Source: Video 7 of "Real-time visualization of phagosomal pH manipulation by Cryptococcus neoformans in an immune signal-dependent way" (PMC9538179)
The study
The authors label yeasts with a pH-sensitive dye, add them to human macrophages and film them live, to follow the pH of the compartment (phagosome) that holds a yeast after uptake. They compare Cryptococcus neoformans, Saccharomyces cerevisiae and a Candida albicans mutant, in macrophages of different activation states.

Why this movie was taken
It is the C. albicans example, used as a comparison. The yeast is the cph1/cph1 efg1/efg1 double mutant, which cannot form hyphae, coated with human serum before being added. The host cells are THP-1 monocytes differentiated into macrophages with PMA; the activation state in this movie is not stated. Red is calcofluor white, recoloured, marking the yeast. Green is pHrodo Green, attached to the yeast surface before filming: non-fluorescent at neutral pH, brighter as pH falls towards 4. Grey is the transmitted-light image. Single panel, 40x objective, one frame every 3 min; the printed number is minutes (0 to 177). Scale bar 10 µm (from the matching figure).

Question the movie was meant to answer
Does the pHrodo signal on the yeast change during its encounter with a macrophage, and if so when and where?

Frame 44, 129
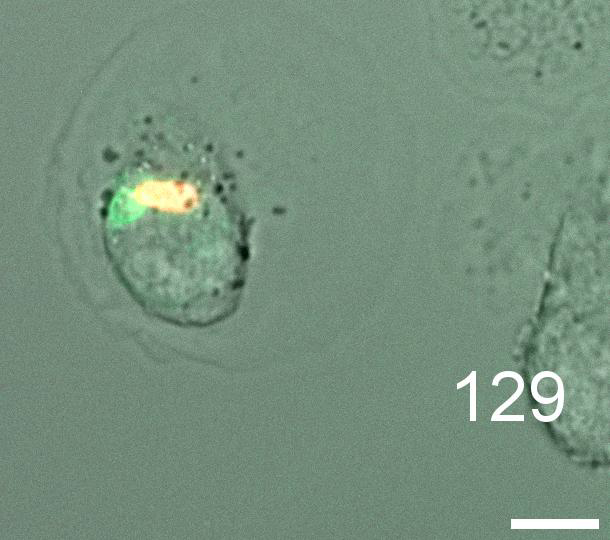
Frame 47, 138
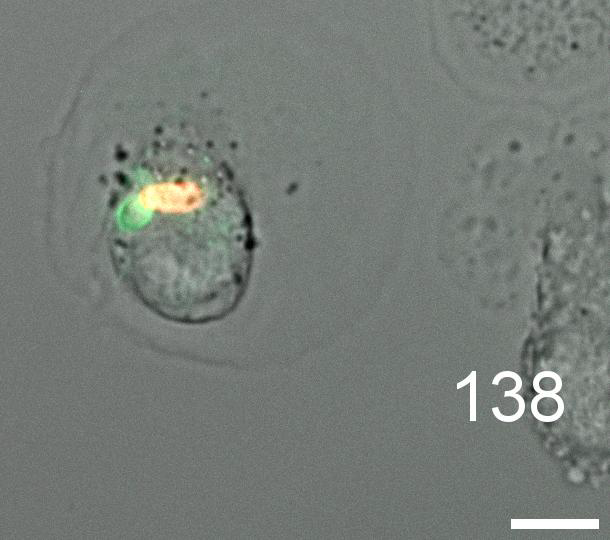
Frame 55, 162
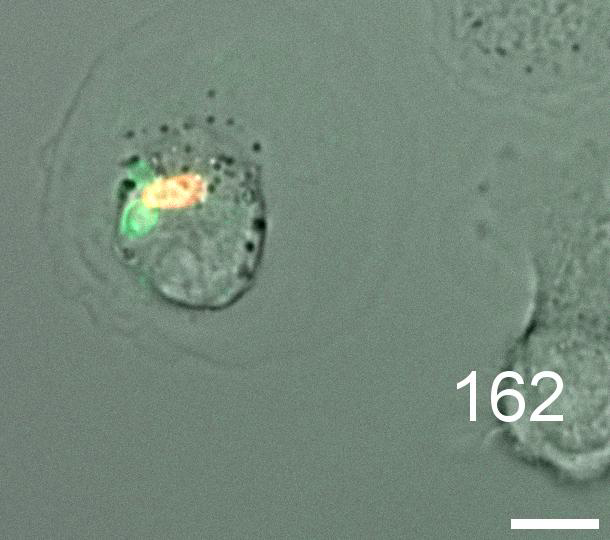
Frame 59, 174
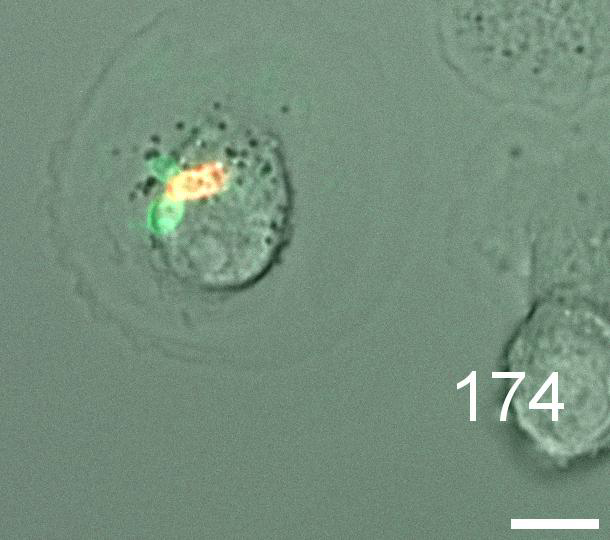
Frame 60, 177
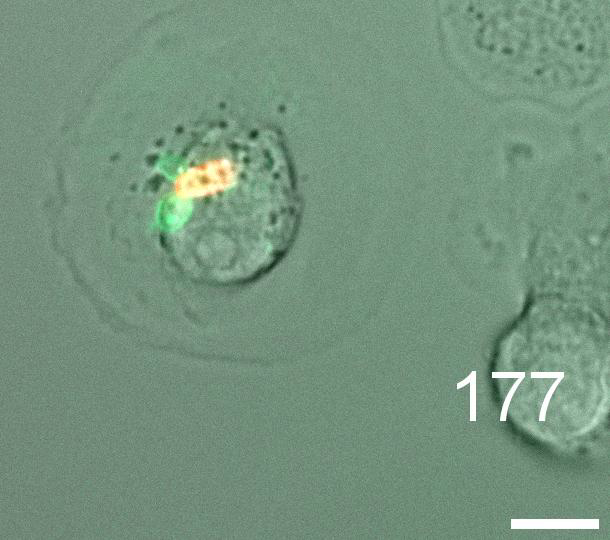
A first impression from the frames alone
Possible second bud forming inside an acidic phagosome. Seen: a pHrodo-positive, calcofluor-poor rounded patch about 2–3 µm across is distinct from 135 min, looks stronger from about 156 min, and keeps its place beside the neck while yeast and host body move and turn. It flanks the same pole as the first bud, on the opposite side, and shares that bud's unusual label pattern (pHrodo with little calcofluor). Established: diploid Candida yeast can bud again near an existing bud site, and a yeast-form cell cycle of very roughly 1.5–2 h would allow a second bud by this time. Inference: the mother may have started another division while its compartment stayed acidic. Growth would then continue without hyphae and without visible neutralisation, and the earlier stop in first-bud growth would be completion rather than acid arrest. A phagosome pocket or tethered vesicle fits almost as well, and the patch looks less rounded at 177 min.

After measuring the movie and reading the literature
Swallowed yeast may start a second bud
In the one filmed Candida yeast of a strain that cannot form hyphae, a rounded outgrowth appeared beside the first bud about an hour after the surrounding macrophage compartment turned acidic, and it was probably a second bud, although no fungal marker proves it.

The question is whether a Candida yeast, already shut in an acidic macrophage compartment, starts to divide again. The missing proof comes first: nothing in the movie marks fungal membrane, septum or nuclei, or the host membrane, and there is one Candida cell in one movie.

The green patch is real. With every frame aligned to the mother yeast, patch green stays near background until about two hours and then rises, while a control spot does not. Its outer edge moves from 1.6 to 3.9 µm between 117 and 165 min, 0.052 µm per minute, while four control lines on the same cell stay flat.

Several things favour a bud. The speed is near that of the first bud, roughly 0.046 µm per minute read by eye. The patch keeps to one shoulder of the mother beside the neck as the cell turns. In the red channel a smooth rounded body fills the green outline and keeps host granules out. Its label pattern is that of the first bud.

Several measurements do not. The body is darker and smoother than the first bud in the same frames. The first bud's own edge wanders by about 1 µm and creeps outward late, so its plateau is not strict. The mother loses green while the patch gains it, as dye moving into a host pocket could do. I therefore put a second bud at about 62% and a host pocket or vesicle at about 30%. A hidden bud rolling into view is unlikely: at the same projected angle of the first bud, the patch was almost absent at 84-102 min and clear at 138-147. None of five other movies shows such a lobe, but none holds Candida.

The source saw part of this. Its legend says pHrodo seems inherited by the growing bud while calcofluor stays with the mother, and the last still of Fig. 1G contains the patch. Figure 2 and Table S1 count pH behaviors, not buds. Elsewhere, other hypha-defective Candida bud inside macrophage phagosomes (PMC12763539), and this mutant genotype's phagosomes remain acidic for four hours (PMC6134096), so the event would be expected.

What could be new is timing: a probable second bud starting about an hour after the pHrodo signal appears, on one mother. Whether the first bud stopped by completion or by acid is untested. Longer filming with a fungal membrane or septin marker and host LAMP1 would settle it.

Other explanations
1. Host-side phagosome pocket or tethered acidic vesicle holding shed pHrodo: about 30%. For: pHrodo-only, smooth and dark with no bright cell body; mother loses green as the patch gains it; some weak green in the host body. Against: near-linear growth for 48 min at about first-bud speed, fixed place on one shoulder, 0 of 5 other movies with such a lobe. The late green spots around S. cerevisiae in Video 1 are small and come as focus is lost. No marker tests it.
2. A body already present that rolled into view: about 5%. For: the first bud's projected angle drifts from 17 to 27 degrees as the patch appears. Against: at matched angle (22.6-24.2 degrees) patch green was 0-8 at 84, 90 and 102 min and 25-32 at 138-147, with protrusion 0-0.8 against 1.3-1.7 µm. Separate pivoting of the first bud is not excluded.
3. Compression, bleed or display switching: about 2%. Against: 15 consecutive frames under both background states, four flat control lines.
4. Another particle arriving: about 1%. No approach seen in the frames viewed.

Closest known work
Nearest: PMC12763539 (opened, passages; published 2025). Hypha-defective C. albicans bud and proliferate inside J774 macrophage phagosomes: over 40% of apm4 null cells and most yeast-locked NRG1oex cells. Same: yeast-form budding in the phagosome. Differs: mutants, host cell, 18 h imaging; passages read show no per-cell pH signal and no timing of successive buds on one mother.
PMC6134096 (opened, passages): cph1/efg1 C. albicans fails to dissipate phagosomal acidity over 4 h. Same mutant and lasting acidity; no budding in the passages read.
PMC5964189 (opened, passages): CFSE wall label leaves C. glabrata parents bright and daughters dim, since bud wall is almost all new. Fits a calcofluor-poor bud; makes a strongly pHrodo-positive bud unexplained.
PMC4006850 (search listing only): C. glabrata replicates in non-acidified phagosomes.
PMC9538179 (source, opened): first-bud dye pattern.
Left as new: timing of a probable second bud against the pHrodo signal on one mother, n = 1.

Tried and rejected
Display switching and compression: rejected. Edge shift from brightening alone: unlikely, since 25% and 40% thresholds give 0.052 and 0.053 µm/min and four control lines are flat. Rigid roll of a hidden bud: not supported at matched angle. Dye spill as in Video 1: not a match. Released dye filling a host pocket: not rejected (a check partly favours it). Blue-channel light corrected for green was too noisy; a green view of Video 6 was saturated. Bud-site search gave nothing decisive.

